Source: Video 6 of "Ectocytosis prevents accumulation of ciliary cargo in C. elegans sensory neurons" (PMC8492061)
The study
The authors express fluorescently tagged ciliary membrane proteins in chosen sensory neurons of C. elegans hermaphrodites and image them together with the amphid sheath glial cell (AMsh), which surrounds the neurons' ciliary bases.

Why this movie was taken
To follow one tagged protein live. GCY-22, a salt-sensing receptor guanylyl cyclase, is fused to wrmScarlet and overexpressed in a single neuron, ASER. The day 1 adult is immobilised with 10 mM tetramisole. A single confocal plane is set at the periciliary membrane compartment (PCMC, the base of the cilium); a bracket labelled "Cilium" shows where the cilium lies. Left panel: GCY-22-wrmScarlet alone, inverted grey (dark = more signal). Right panel: the same field, GCY-22-wrmScarlet in magenta, cytoplasmic CFP in AMsh in blue/cyan, over a greyscale view of the head. Orange arrowheads were added by the authors. Stated frame interval 1.27 s; the printed clock runs 0 to 628 s, although the caption says 12 min. Scale bar 5 µm.

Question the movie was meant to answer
How does the GCY-22-wrmScarlet signal at the ASER ciliary base behave over time, and where does it lie relative to AMsh?

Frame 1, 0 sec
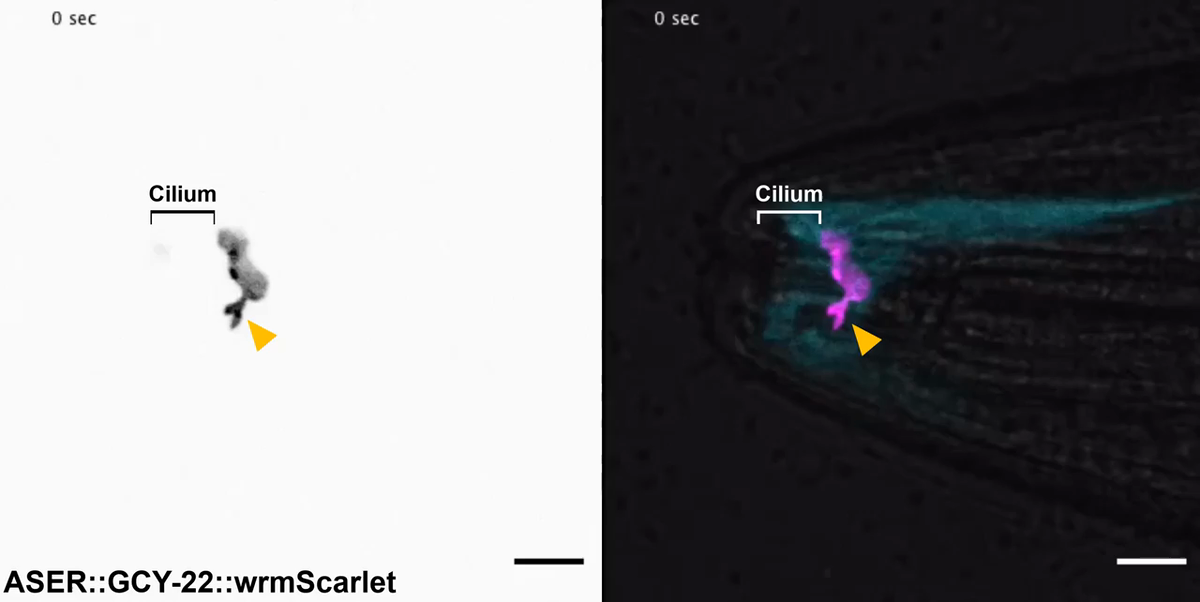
ASER is a salt-sensing amphid neuron whose dendrite ends at the nose in a cilium. Its base, the PCMC, is embedded in the sheath glial cell AMsh, which also forms part of the channel housing the cilium. In other work, receptors such as GCY-22 arrive by vesicle at the ciliary base, enter the cilium partly by intraflagellar transport and collect at its tip; surplus can be retrieved by endocytosis or shed as extracellular vesicles. Overexpression probably strains this balance, and the movie asks where the excess goes and whether the surrounding glia meets it.

At the start, GCY-22-wrmScarlet is heavily loaded at the ciliary base. The cilium itself shows only a faint spot near its distal end, perhaps the tip pool, although a single plane set at the PCMC could miss much of the axoneme. The labelled base is irregular and spans about 7 µm, with dense patches along one edge of a paler body, and it narrows into an intensely labelled, forked protrusion at the arrowhead. This suggests receptor-rich membrane bulging out of the PCMC. AMsh cytoplasm flanks it, and the fork lies in or beside a CFP-poor gap, possibly a pocket in the glia. The protrusion still looks continuous with ASER, so no release or glial uptake is shown yet.

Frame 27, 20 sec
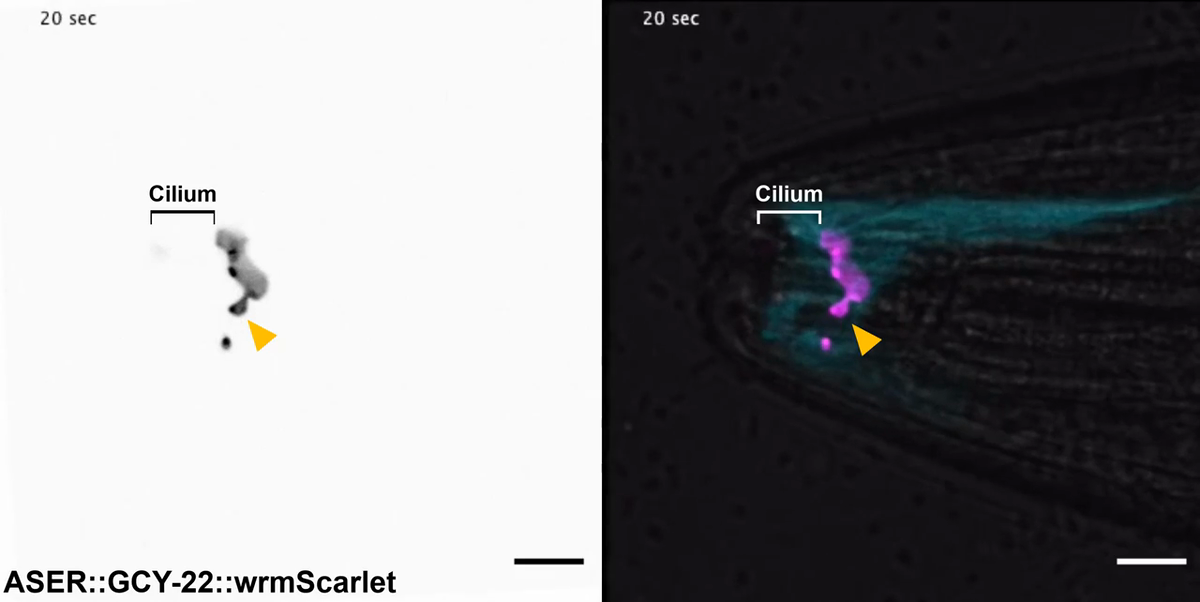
ASER is shedding part of its receptor-laden base. Over the first 8 s, the forked protrusion draws into a single finger and a constriction forms partway along it, leaving a bulb at the base and an elongated distal piece. Between 8 and 12 s the link is lost, and by 20 s a compact GCY-22-wrmScarlet body, under 1 µm across, sits about 2.5 µm from the remaining rounded stump. The rest of the PCMC barely changes, so only the tip is being lost.

Slow necking followed by a sudden jump suggests membrane scission under tension, with either the neuron budding or AMsh pulling; an unresolved thin tether cannot be excluded. The body is faint at 12 s and strong at 20 s, probably because it passed through the focal plane.

It now overlaps CFP-positive AMsh beyond the gap, consistent with glial capture, but one plane cannot distinguish a vesicle inside the glia from one resting in a fold of its surface.

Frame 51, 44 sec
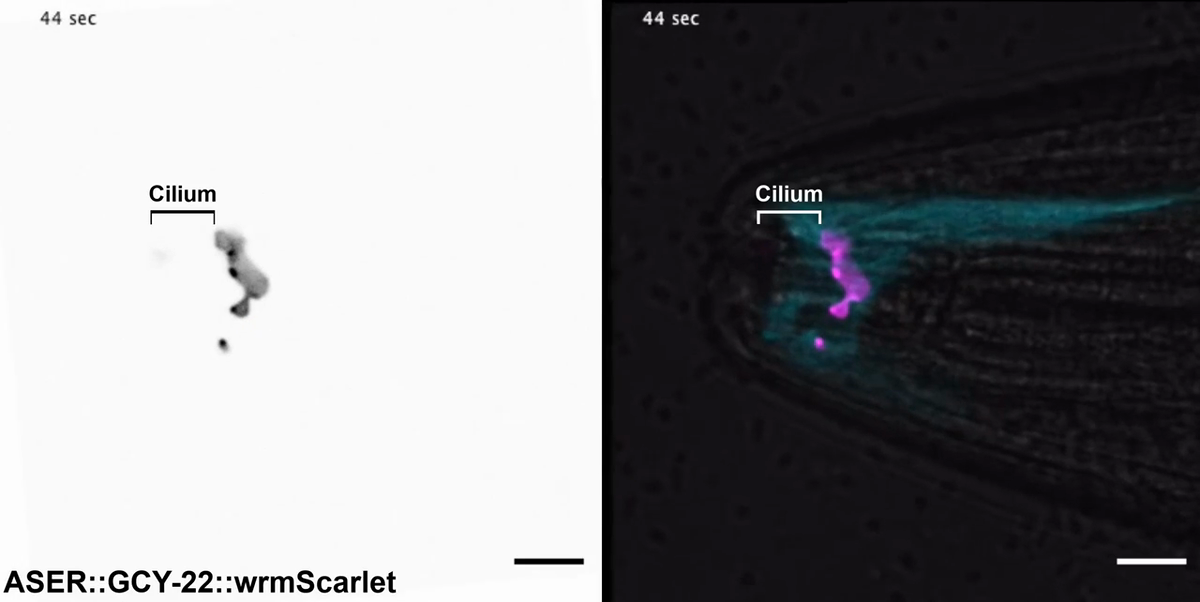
The shed GCY-22 body now behaves as an object separate from ASER. It stays within the CFP-positive AMsh region and ends only about a quarter of a micrometre noseward, jittering by a similar distance from image to image, while the stump and the rest of the PCMC hold their positions. Whole-head movement therefore cannot explain the jitter, and the independent motion, with no recoil or reconnection, weakens the thin-tether alternative.

A net drift near 10 nm/s is far slower than typical motor-driven vesicle runs and barely exceeds the jitter, so the body is probably confined, either in a glial compartment or in a fold of AMsh's surface. Its small changes in shape and brightness probably reflect tumbling or slight focus shifts. The receptor stays concentrated rather than spreading, so the body has not visibly merged with a larger membrane. Because mScarlet-type proteins tolerate mild acidity, the lasting signal does not tell us whether it has entered an endolysosome. ASER starts no replacement protrusion here.

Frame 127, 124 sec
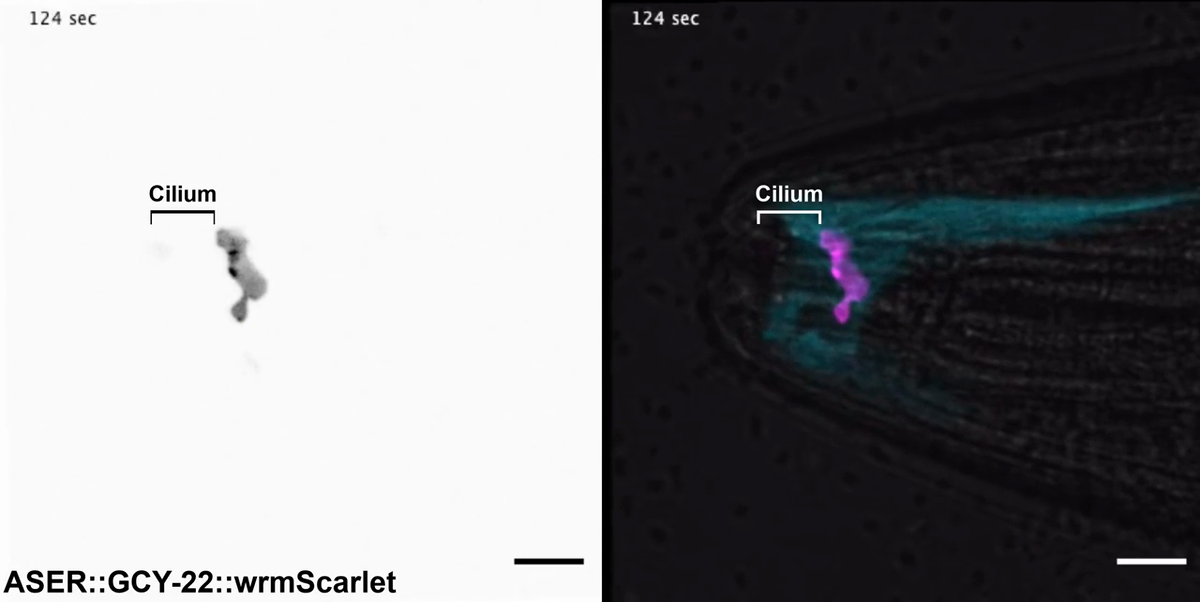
The shed GCY-22 body leaves its resting place in two abrupt steps through the AMsh territory, away from the ASER base and toward the tail. It hardly moves until 56 s, shifts about 1.3 µm by the next image at 60 s, edges partly back and brightens by 76 s, then shifts another 1.1 µm by 80 s and slows as a faint smudge about 2.7 µm from its 44 s position. Each step implies at least 0.3 µm/s, fast enough for motor transport or for sudden release from a hold, so the earlier confinement was temporary. The AMsh cell body lies in this direction, but movement along the glial surface would look similar in one plane.

The body dims with each tailward step and brightens as it edges back, while ASER stays bright, arguing against bleaching. It is probably moving obliquely out of the focal plane; dispersal or degradation is not shown.

Meanwhile, ASER reshapes the stump. Its noseward lobe draws in mainly between 84 and 88 s, and by about 120 s the stump is a teardrop on a narrow neck. This may prepare another shedding event, but the stump remains attached.

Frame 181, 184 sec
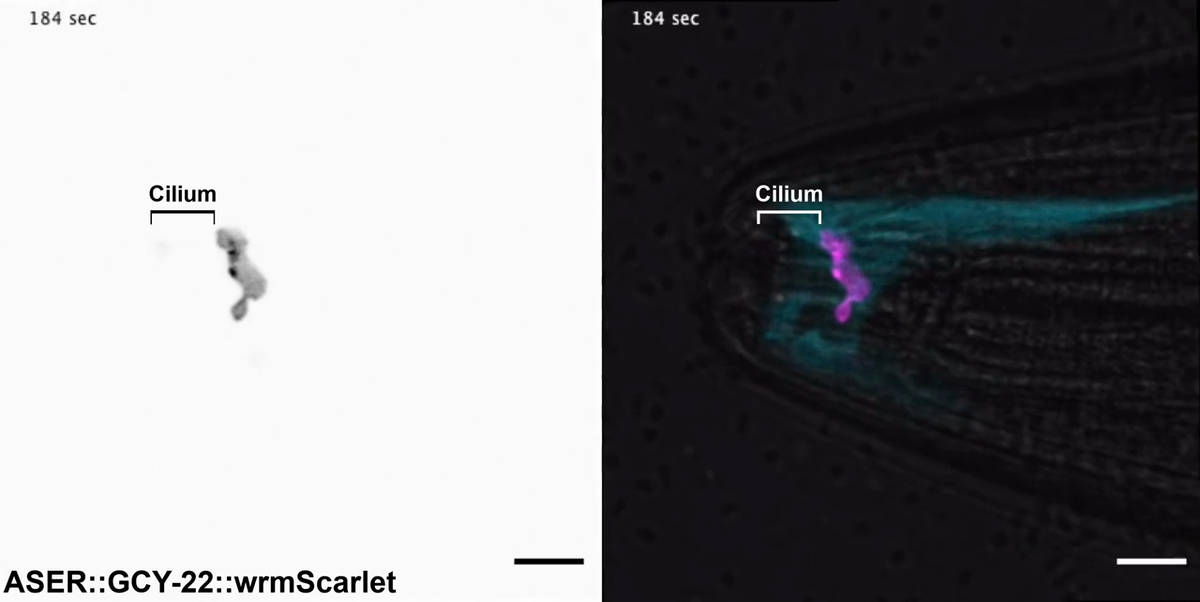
ASER keeps its remaining protrusion as a bulb on a narrow neck, without clearly thinning or cutting the neck. The teardrop seen earlier looks more like a bulb on a stalk from about 136 s, but the neck's width and its GCY-22 content relative to the PCMC only fluctuate, ending at 184 s close to where they were at 124 s. The bulb's end hardly advances, so there is no sign of new membrane extending outward. The first scission followed its constriction within seconds; here the neck holds for a minute, which suggests that a narrow neck can be stable under the local balance of tension and bending. The rest of the PCMC stays loaded with GCY-22, so there is no general clearance of the base.

The shed body has stopped its tailward run and lingers in the same part of AMsh. It nearly vanishes at 136 s, returns as a small spot around 160–172 s, and is faint again at 184 s. That recovery favours movement through focus over steady degradation or bleaching as the cause of its dimming, though slow loss could also contribute. Whether it is inside AMsh remains unresolved.

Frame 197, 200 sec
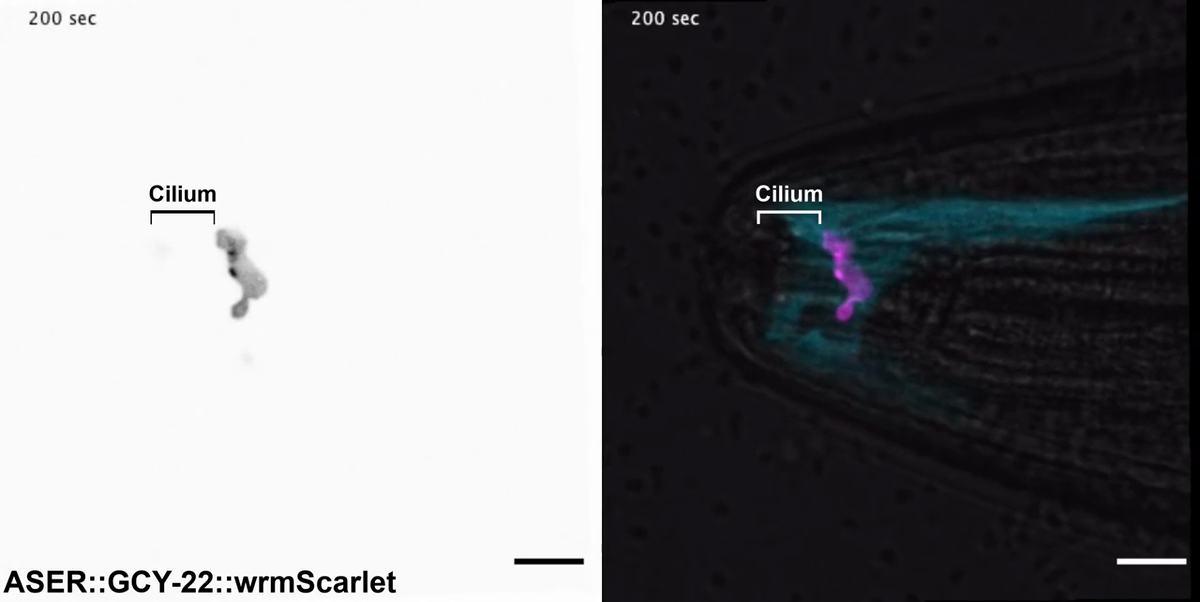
ASER holds its bulb on the narrow neck without cutting it. The neck is, if anything, slightly fuller than at 184 s and the bulb slightly more compact, so nothing here moves toward a second scission. Membrane tension and scission machinery may be balanced, or the neck may simply be stable. GCY-22 remains dense in the rest of the PCMC. Its signal falls by nearly a tenth while the head slips, which probably reflects focus and bleaching more than emptying of the base.

The shed body is still detectable in the AMsh territory, sharpening slightly from about 192 s and wandering roughly 0.6 µm noseward, with a small step back on the way. Its recovery again favours changes in focus over progressive degradation. The whole head slipped by a similar distance and the movie was realigned, but ASER and AMsh stay in register, so the shift is probably real. This back-and-forth fits local wandering better than continued tailward transport, and does not show whether the body is inside AMsh.

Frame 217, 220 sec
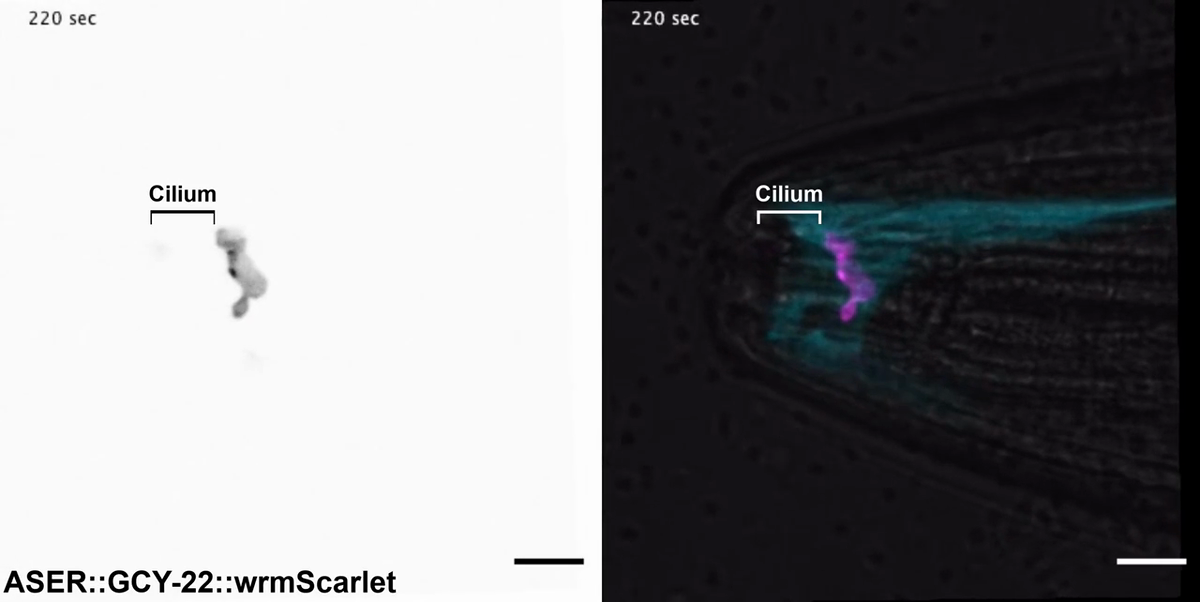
ASER keeps its bulb attached, and the neck does not narrow over these 20 s. The protrusion therefore has a lasting narrow-necked form. Overexpressed receptor remains concentrated at the base, so the first shedding event has not visibly relieved the load. The base's signal does drop by about another tenth, but evenly across its pale body and with no new body leaving ASER, so bleaching or focus is more likely than export.

The shed body stays faint and detached beside the lower part of the AMsh territory. It is nearly stationary until about 216 s, then sits roughly 0.3 µm farther tailward at 220 s, undoing part of its recent noseward shift. ASER and AMsh remain in register, but a step this small in such a weak, blurred spot could reflect a change in focus as much as real motion. It fits local wandering better than sustained motor-driven transport, and neither degradation nor glial internalisation can be read from it.

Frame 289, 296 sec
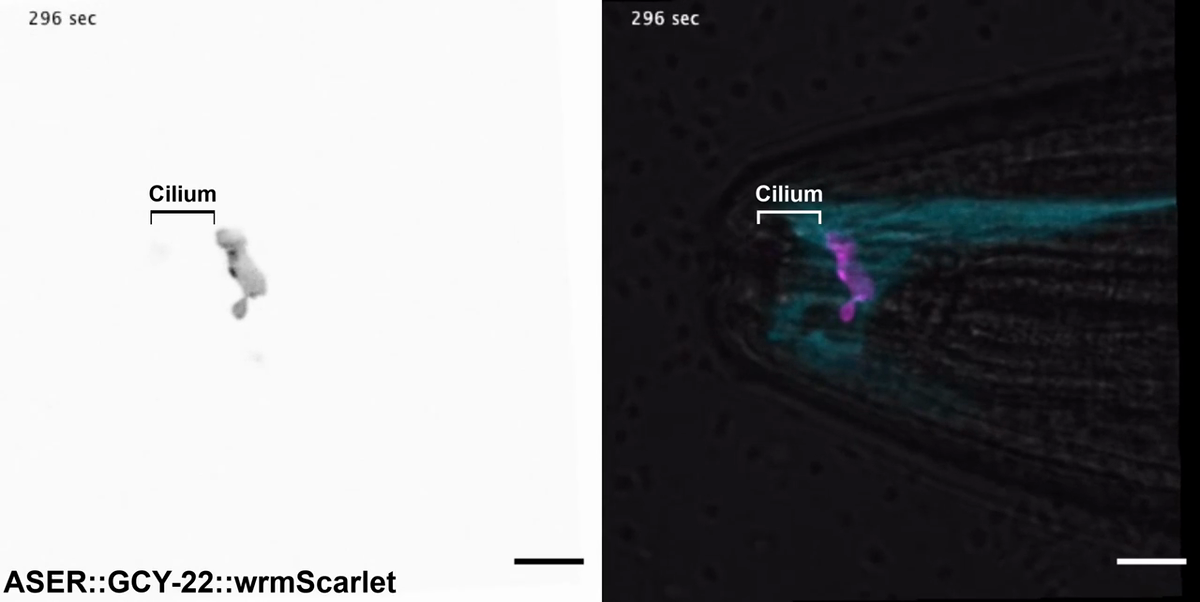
ASER narrows the neck of its protrusion without cutting it. The neck is unchanged until about 244 s, then loses roughly half of its GCY-22 by 268 s and stays at that level to 296 s, leaving a small rounded bulb on a clearly slimmer stalk whose far end has barely advanced. As the neck thins, a dense GCY-22 band appears along the PCMC edge at the stalk's root and the lobe becomes more angular. Membrane has therefore probably drained from the neck, at least partly back into the base, under either neuronal constriction or glial traction. The timing suggests a discrete step followed by a hold, not steady progress; no gap has opened and the base remains loaded with GCY-22.

The shed body keeps wandering in the lower AMsh territory. It shifts tailward by 232 s, returns by 240 s, drifts tailward again, then moves about 1.2 µm noseward within 4 s and brightens sharply at 268 s before fading tailward by 296 s. With ASER and AMsh steady, such reversals suggest movement back and forth through focus rather than directed transport. Its persistence as a compact spot argues against full dispersal, but glial internalisation remains unproven.

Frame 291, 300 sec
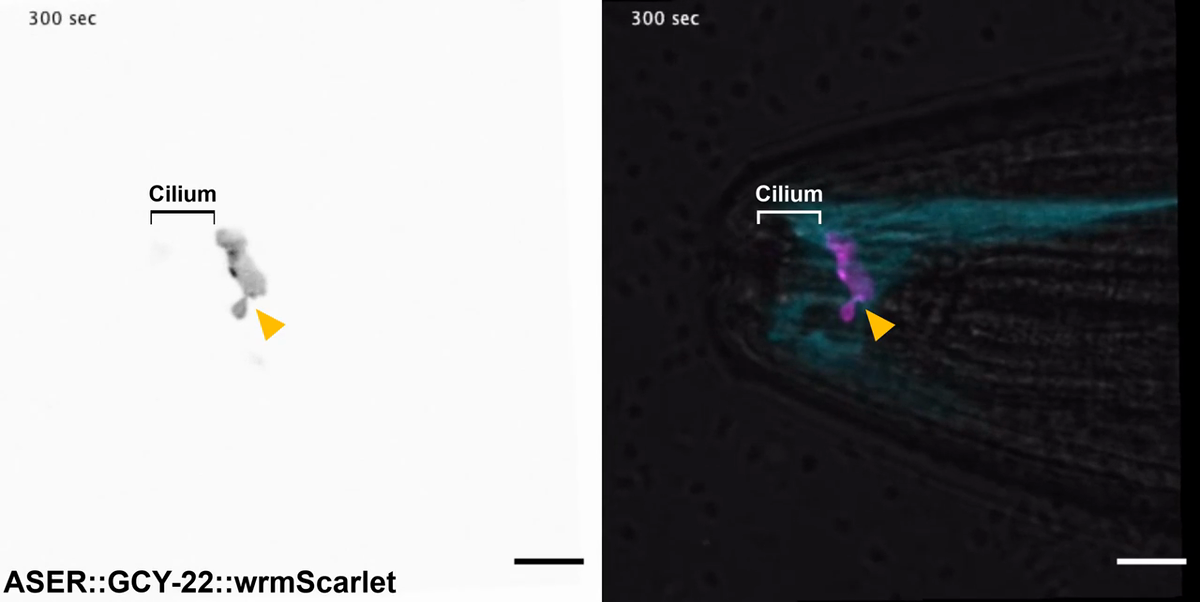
ASER still holds its bulb by the slim neck, and no gap opens over these 4 s. The authors' arrowhead now marks this junction, but its appearance is an annotation and not evidence of scission. The bulb keeps its size and position, and the neck is no more than marginally fainter, which is within frame-to-frame variation. The GCY-22 in the neck is probably dim because so little membrane remains there. A stalk narrower than the optical resolution would look this weak while still connecting bulb and PCMC.

The first scission followed its visible constriction within seconds, whereas this neck has persisted for minutes. Narrowing alone therefore does not seem enough to cut the membrane, and a further step, such as a rise in tension or recruitment of scission machinery in ASER or a pull from AMsh, may be needed. The bulb still borders the CFP-poor gap in AMsh, and the shed body remains a faint smudge deeper in the glial territory, with no resolvable movement.

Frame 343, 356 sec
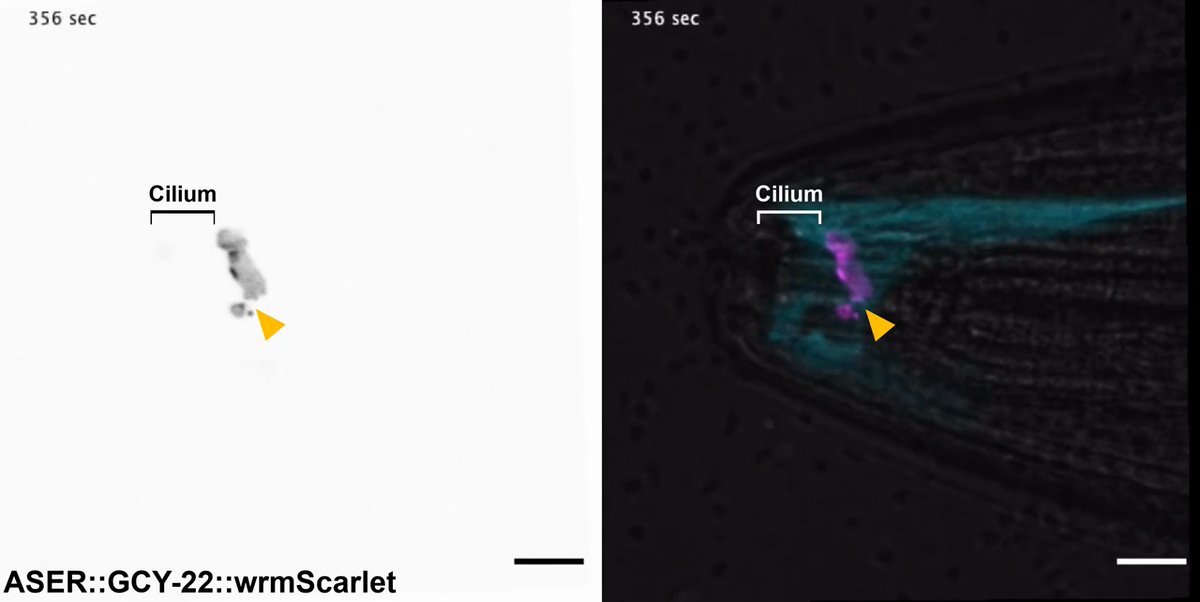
ASER now appears to cut off its second bulb, after minutes on a thin stalk. The bulb becomes squatter and broader, and from about 316 s the stalk continues as a strand along the bulb's tailward side, ending in a dense GCY-22 spot. The link still carries signal at 340 s, fades at 344–348 s and gives way to a narrow GCY-22-poor gap by 352–356 s. The dense spot slides from the bulb's far end to its tailward side and separates at 348–352 s as a tiny punctum. It therefore comes from a receptor-rich patch already on the bulb, not from the part of the neck that broke. So the neck was a slow intermediate, not a stable end state.

Unlike the first shed body, this bulb does not jump away: it stays a few tenths of a micrometre from ASER, in the CFP-poor gap in AMsh. This suggests less stored tension or no strong glial pull, though a link too thin to resolve or out of focus could remain. The PCMC stays loaded with GCY-22, so shedding removes only local membrane.

The first body briefly sharpens at 336 s, then lies about 1 µm tailward and nearly vanishes by 356–360 s, still wandering in or along AMsh.

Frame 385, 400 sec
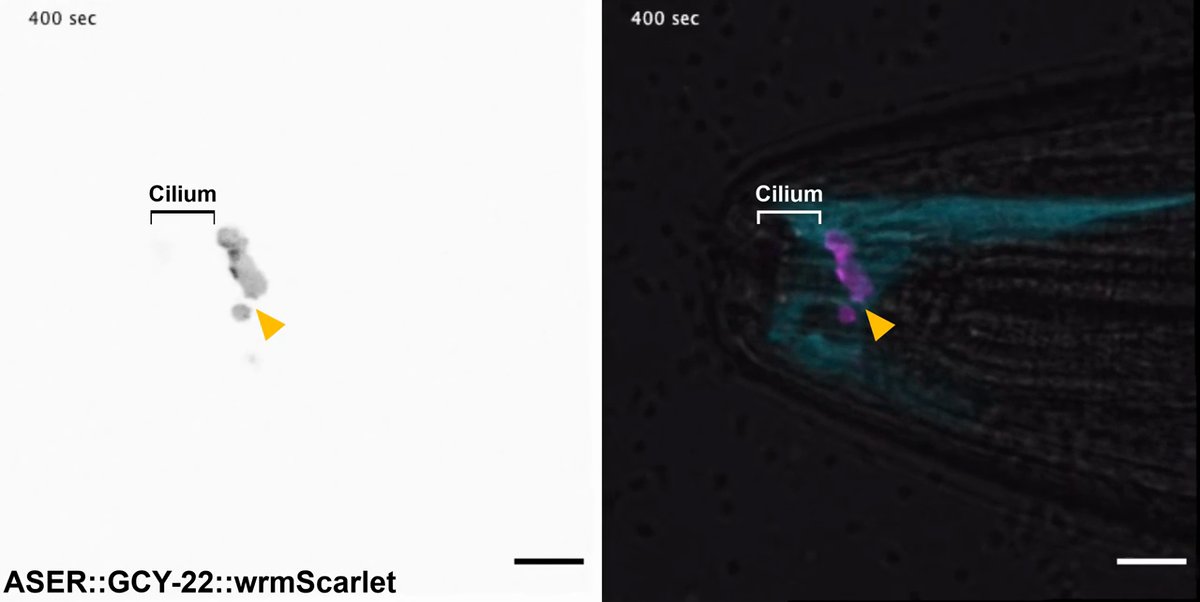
ASER's second bulb stays cut off: the GCY-22-poor gap persists for over 40 s, clears almost to background and widens from about a quarter to half a micrometre. This strengthens the case for scission, though an unresolved tether is still possible. The tiny punctum beside the bulb remains distinct until about 376 s, touches the bulb's edge at 380 s, and by 384 s is a dense bump on its tailward side, leaving a single rounded body about 1.3 µm across at 400 s. The punctum had separated from this same side of the bulb, so it was probably still joined by a fine neck and drawn back by surface tension, although drift into overlap would look similar. The dense cap on the bulb's ASER-facing side fades over the same period. The cut end of the PCMC also becomes smoother and rounder, as expected of membrane relaxing once a pull is released.

The bulb barely moves within the CFP-poor gap, so AMsh shows no visible uptake of it yet. The first shed body comes back as a compact spot about 1 µm noseward by 364–372 s, then stays there with varying brightness, again arguing against its dispersal. The base remains loaded with GCY-22.

